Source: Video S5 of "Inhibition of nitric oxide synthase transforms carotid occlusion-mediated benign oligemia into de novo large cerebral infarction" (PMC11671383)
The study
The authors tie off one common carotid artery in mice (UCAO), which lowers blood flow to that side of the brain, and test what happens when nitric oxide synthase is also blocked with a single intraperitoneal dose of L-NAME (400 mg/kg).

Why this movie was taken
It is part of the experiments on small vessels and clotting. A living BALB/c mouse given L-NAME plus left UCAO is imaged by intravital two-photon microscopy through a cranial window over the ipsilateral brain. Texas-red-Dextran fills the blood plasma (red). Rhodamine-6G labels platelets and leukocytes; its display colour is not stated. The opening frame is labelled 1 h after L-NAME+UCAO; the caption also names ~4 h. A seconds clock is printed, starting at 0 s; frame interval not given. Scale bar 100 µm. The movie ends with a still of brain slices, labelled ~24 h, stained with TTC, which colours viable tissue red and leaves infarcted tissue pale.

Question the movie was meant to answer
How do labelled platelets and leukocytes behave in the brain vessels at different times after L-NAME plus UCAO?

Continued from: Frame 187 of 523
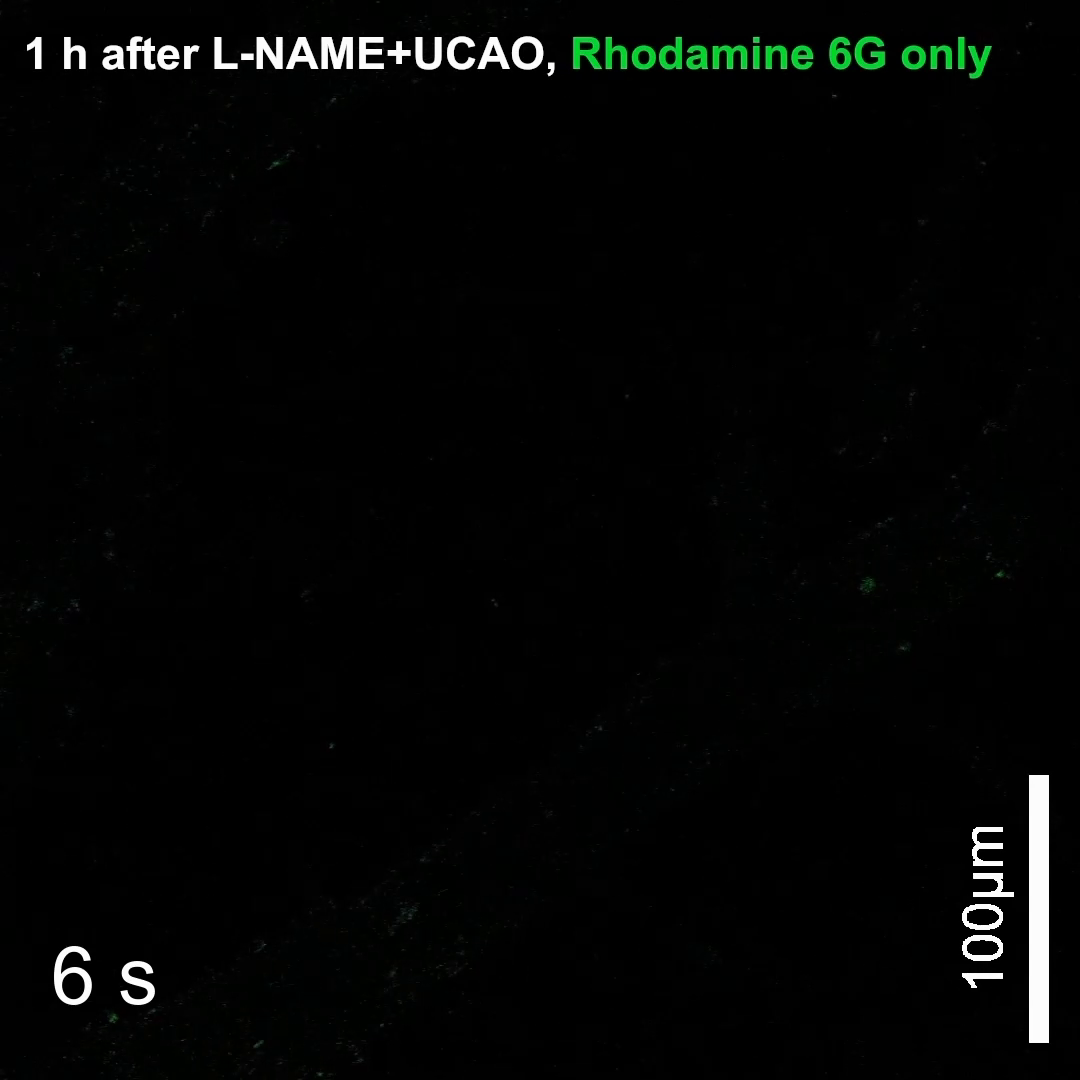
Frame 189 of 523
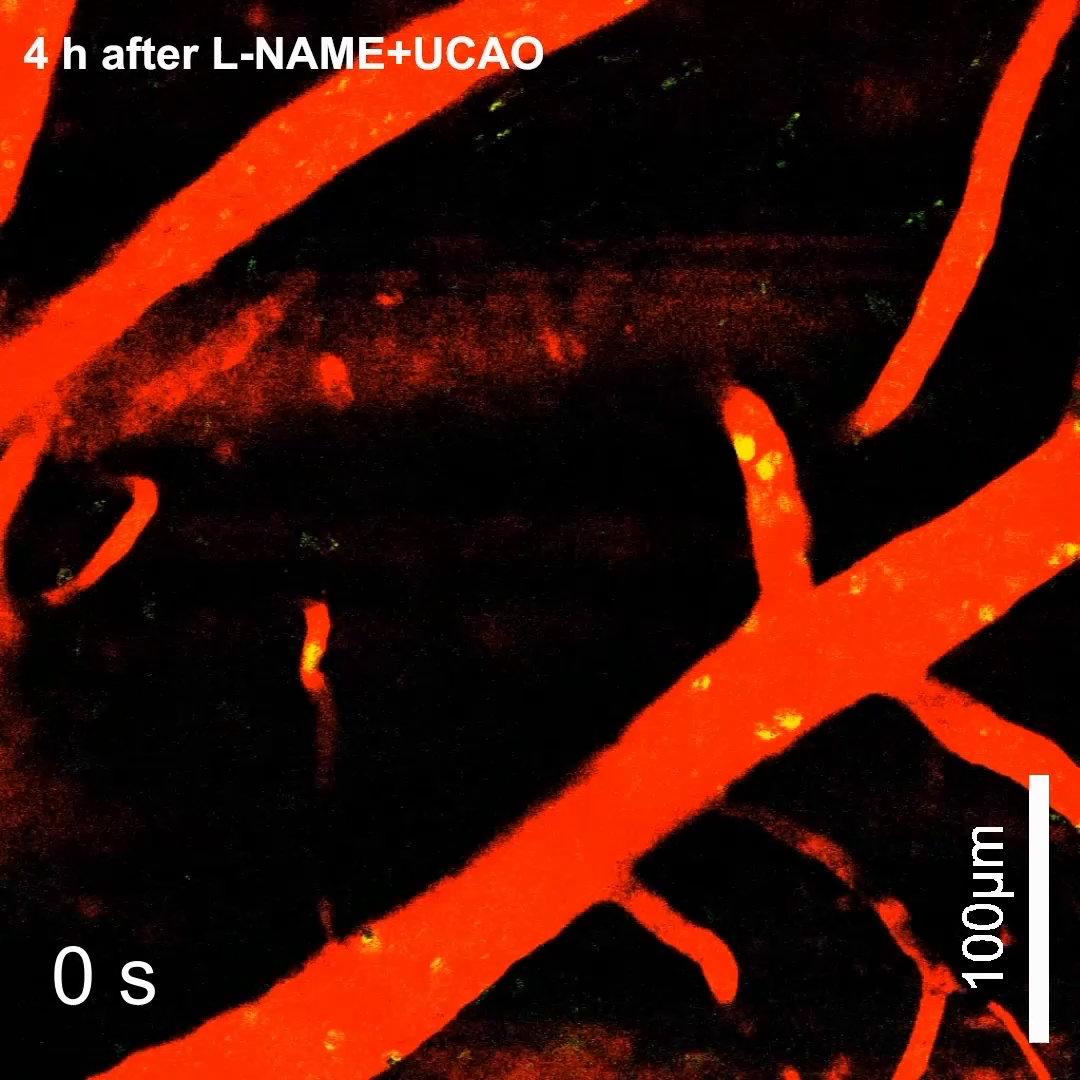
By 4 h, the vessels contain many more labelled cells, probably leukocytes and small platelet clumps gathering along the endothelium. The movie has skipped about three hours, so how they built up is unseen. Compact Rhodamine-6G spots about 5–10 µm across, single or paired, now lie along the trunk, several close to its wall, and two large ones sit in a side branch. These are mostly larger and brighter than the 1 h specks, although dye dosing or display gain could exaggerate the difference. The upper vessel holds only smaller specks.

The upper vessel also looks narrower, about 30–40 µm where it was about 35–50 µm, while the trunk keeps its calibre. Loss of nitric oxide could constrict an arteriole selectively, but a changed focal plane could mimic this. In human skin grafts, L-NAME increases leukocyte rolling through selectins and also increases adhesion (PMC3414823); similar changes could act here. One frame cannot separate adhesion from rolling or passage.

Dextran still fills the trunk and main branches, so no occlusive thrombus is evident there. A labelled cell spans much of one capillary segment, a possible plug, though the fading dextran beyond it may simply be leaving focus.

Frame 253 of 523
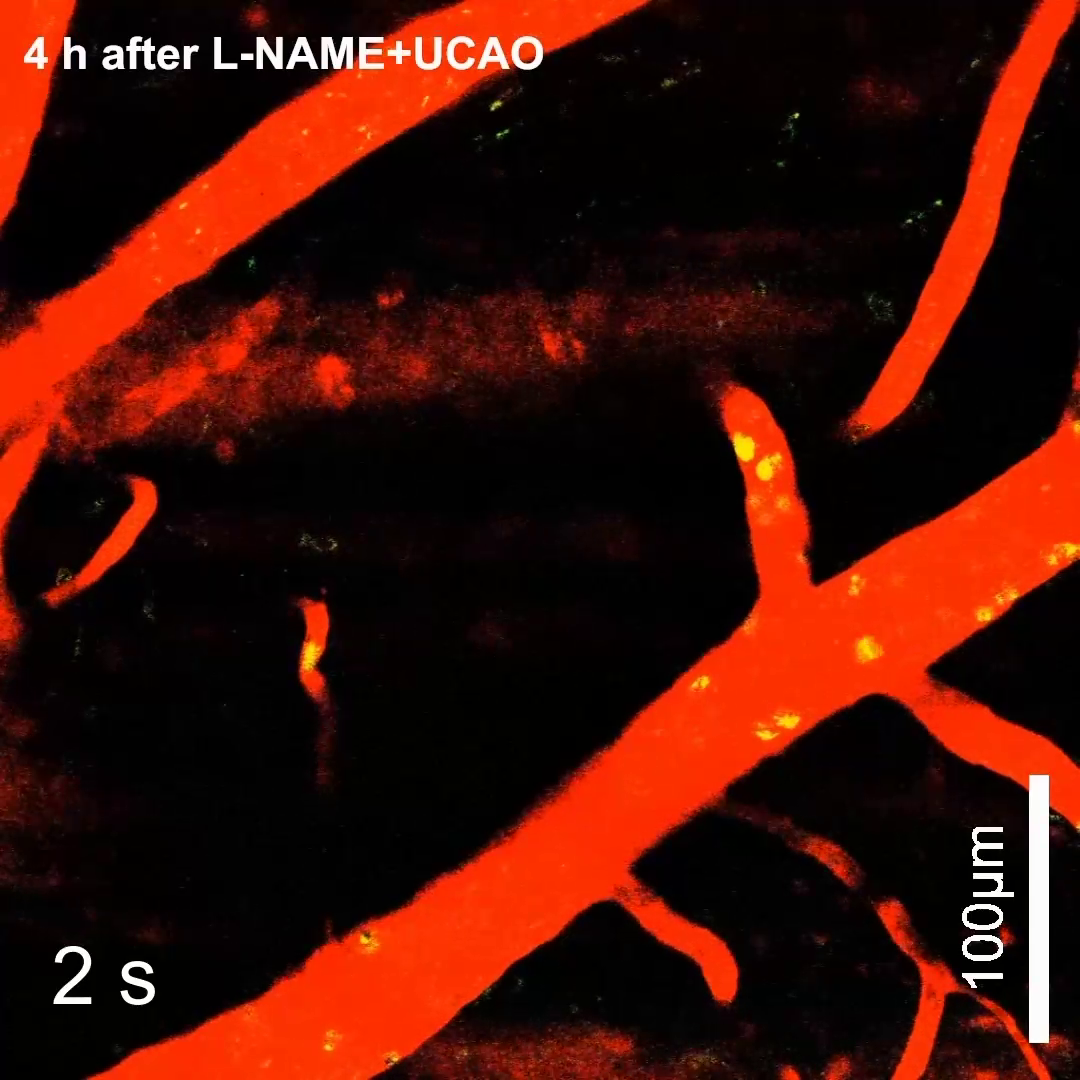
Most of the large labelled cells seen at 4 h are held in place while blood moves past them, but flow differs sharply between vessels. The pair near the trunk wall, several single cells and the two large side-branch cells keep their positions from 0 to 2 s, so tethering or adhesion to endothelium is likely, though firm arrest is usually judged over at least 30 s (PMC3610295).

A cell about 10 µm across shows what capture may look like. It appears in the trunk, jumps roughly 24 µm between successive images, at a few hundred µm/s, then brakes to about 60 µm/s near the branch junction. Other spots cross the trunk in about a tenth of a second, so the trunk is not stagnant.

In the upper vessel, by contrast, small labelled specks drift together one way at about 30–50 µm/s, slow, and almost stop by 1 s. The whole blood column has therefore nearly halted, as weak or fluctuating driving pressure would produce; these specks are suspended rather than stuck.

The labelled cell in the isolated capillary segment does not move, strengthening the case for a leukocyte plug. The trunk stays wide open.

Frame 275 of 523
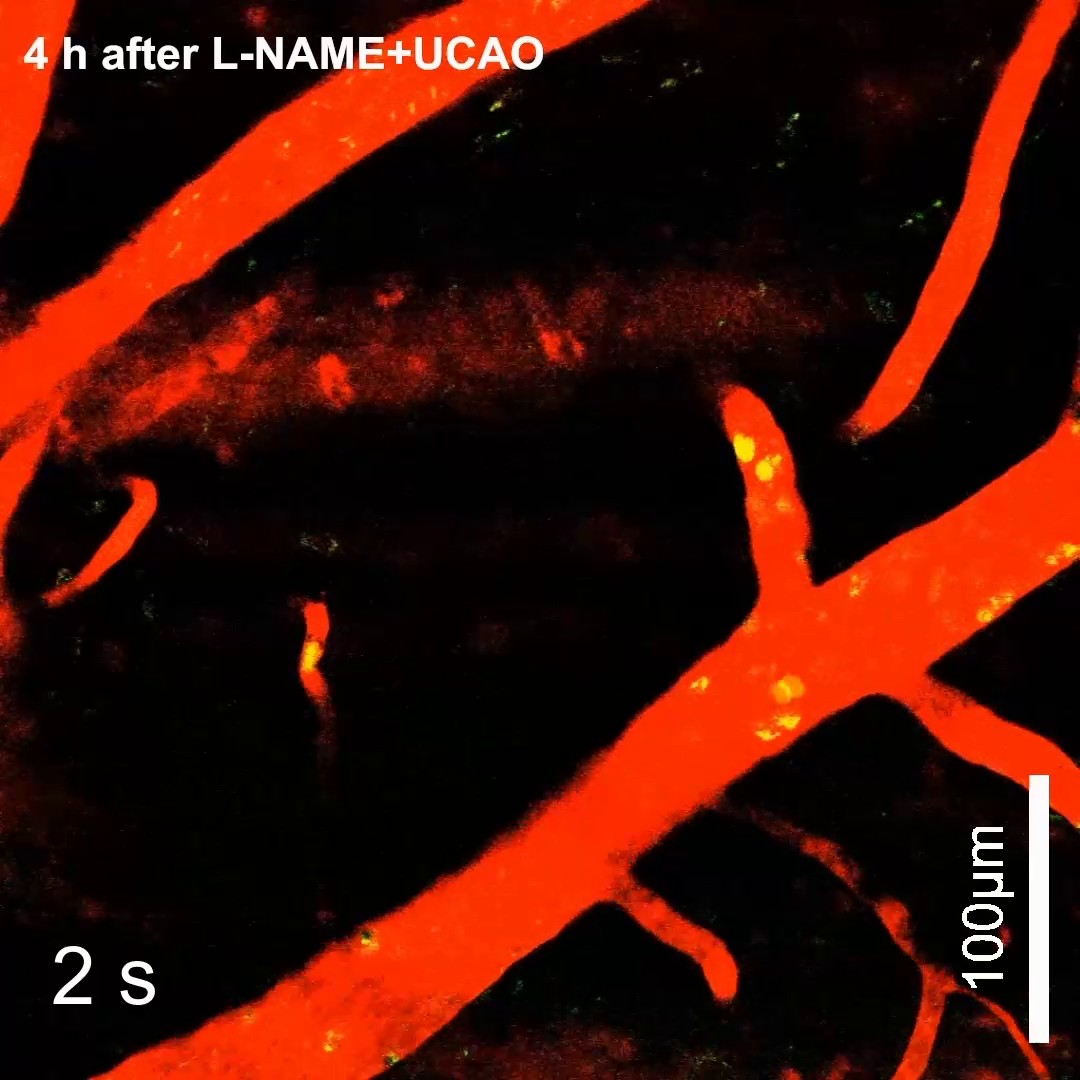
One labelled cell now moves along the trunk as rolling leukocytes do, while others stay held. The roughly 10 µm cell captured near the branch junction, large enough to be a leukocyte, travels about 33 µm down the trunk in about 0.7 s, near 45 µm/s on average, and slows as it nears the wall-side pair without joining it. Other labelled cells still cross the trunk too fast to follow, so sluggish flow is a poor explanation. P-selectin bonds that repeatedly form and break would produce such slow, uneven travel. The cell lies over mid-lumen, so it is probably rolling on the wall above or below the middle of the optical plane.

Its direction shows which way the trunk flows. In the upper vessel the nearly halted specks begin to drift back, opposite to their first motion, at about 10 µm/s. That reversal indicates a to-and-fro blood column, perhaps between competing inflows.

The wall-side pair, side-branch cells and capillary cell keep their places, strengthening the case for adhesion and a capillary plug. Dark streaks newly visible in the trunk's downstream part are probably red cells, perhaps unmasked by reduced dextran saturation.

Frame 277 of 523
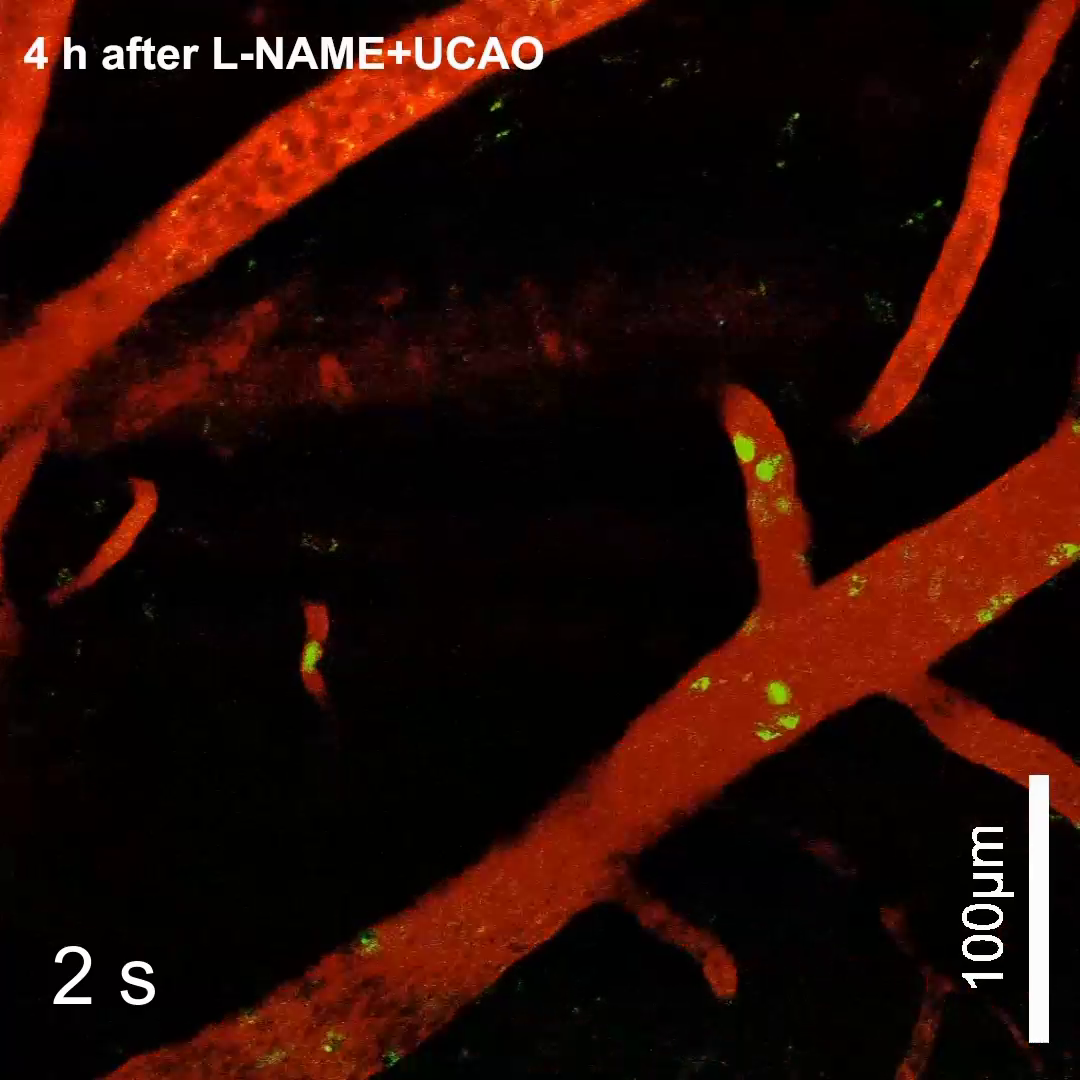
The large labelled cell in the trunk, probably a rolling leukocyte, keeps moving downstream, advancing about 3–4 µm in less than a tenth of a second while the wall-side pair next to it stays fixed. Cells in the same stretch of blood therefore differ, as expected if some are held by the endothelium and this one is rolling. It has drawn level with the pair but still shows a gap, so they have not aggregated.

The dextran dims everywhere while Rhodamine-6G stays bright, so this is probably the same display fade as at 1 h, and the thin capillary beside the trunk has not necessarily closed. The weaker plasma signal unmasks red cells in the upper vessel as roundish gaps about 5 µm wide. Fast-moving cells would smear during scanning, so these sharp outlines agree with the nearly halted column already shown by its drifting specks.

The labelled cell in the capillary still spans much of its lumen, with plasma on both sides, consistent with a leukocyte plug. No large clot is exposed in the trunk.

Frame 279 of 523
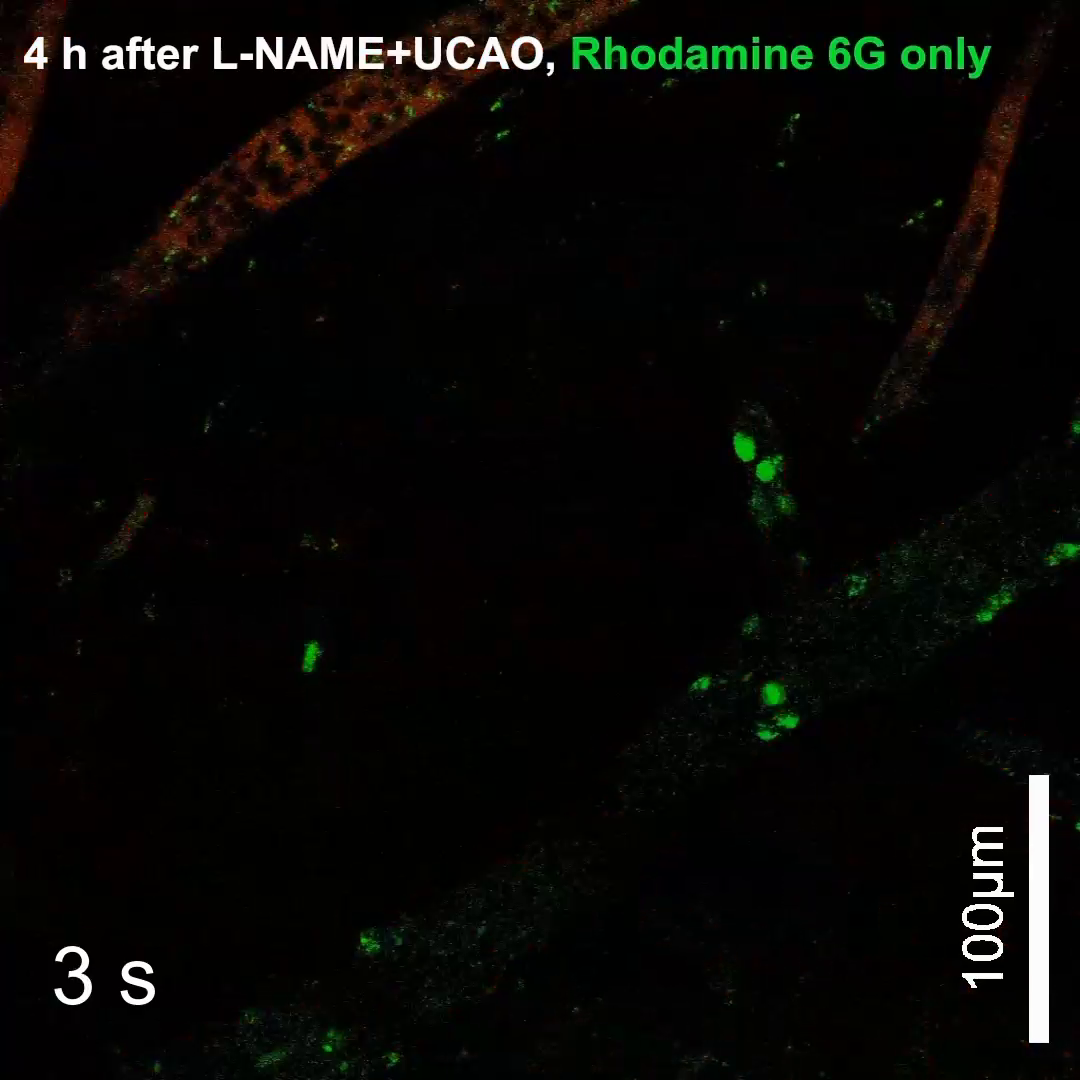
With the plasma signal removed, the labelled cells at 4 h appear as separate single cells, pairs and small groups, with no clot bridging the trunk. The new "Rhodamine 6G only" label confirms the display fade. Cells sit along both trunk margins, and fainter ones lie beside the two bright side-branch cells; all hold their places, consistent with adhesion to endothelium. Compared with the matching 1 h view, accumulation looks clear. However, the diffuse trunk signal and tissue specks are also brighter, so gain or dye loading probably differs.

The large cell over mid-lumen moves about 2 µm farther downstream while the adjacent pair stays fixed. Over less than a tenth of a second that is still tens of µm/s, so it is rolling on rather than arrested.

The capillary cell is rod-shaped, about 5 by 11 µm, fitting a leukocyte squeezed by a narrow lumen. Residual dextran in the upper vessel outlines crowded, roundish red cells, as expected where the blood has almost stopped.

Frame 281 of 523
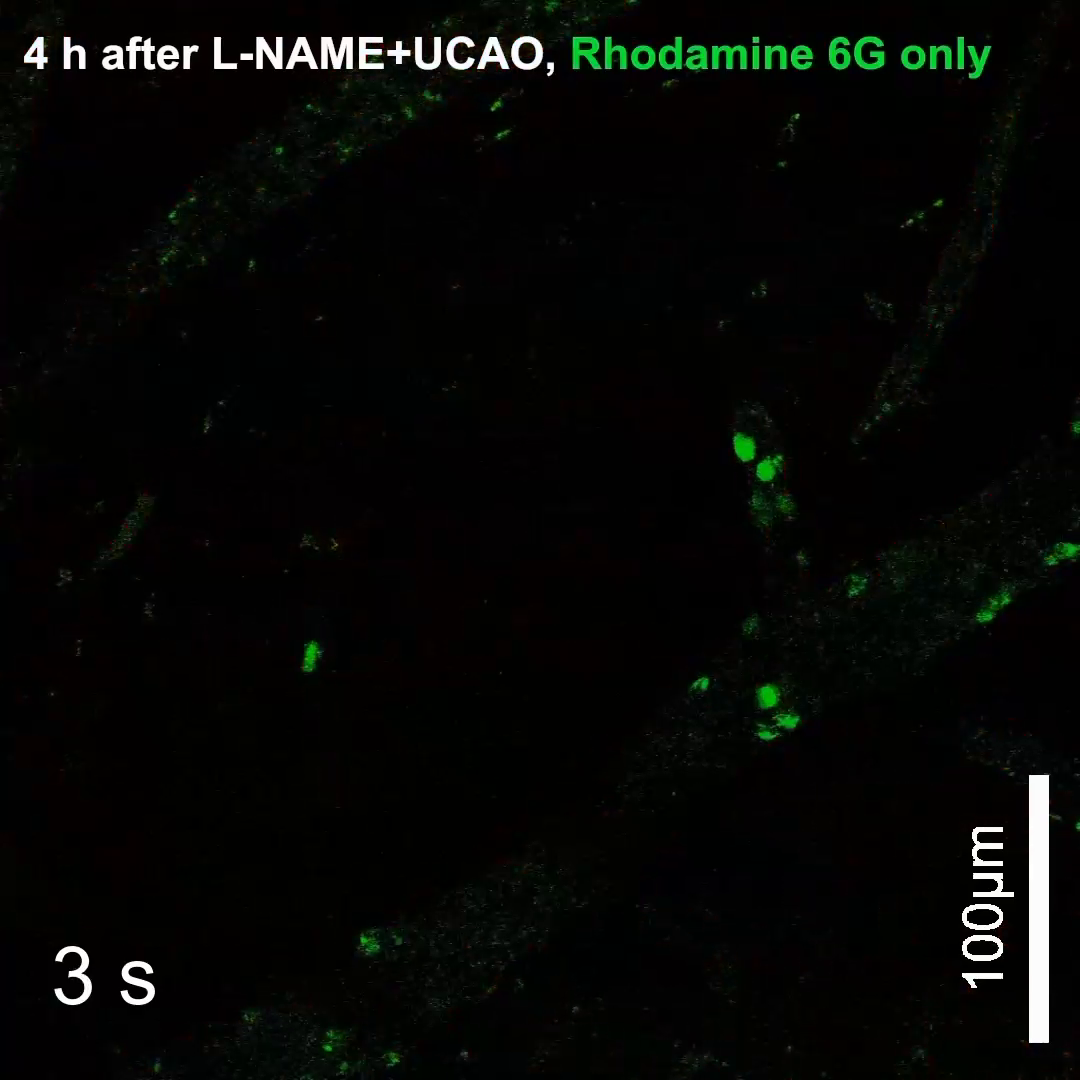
The labelled cells at 4 h are unevenly spread between vessels. With the last dextran signal gone from the display, the upper vessel and the mottled branch show no large bright cells like those in the trunk and its side branch. The upper vessel has only small Rhodamine-6G specks, about 2–4 µm across, possibly single platelets. They barely shift here, but earlier they drifted together with the blood, so they are probably suspended in a nearly halted column rather than attached.

This contrast is informative. If slow flow alone retained cells, the sluggish upper vessel should hold more than the faster trunk. Retention in the trunk and its branch therefore points to adhesive endothelium. In injured mouse cortex, leukocytes roll and stick mainly in pial venules and hardly in arterioles (PMC3610295), so the trunk may be a venule and the upper vessel an arteriole. One optical plane could also miss cells on the upper vessel's roof or floor.

The large cell in the trunk moves about 2 µm farther along its path while the adjacent pair holds position, so it is still rolling. The capillary cell and side-branch cells stay put, and no clot spans a lumen.

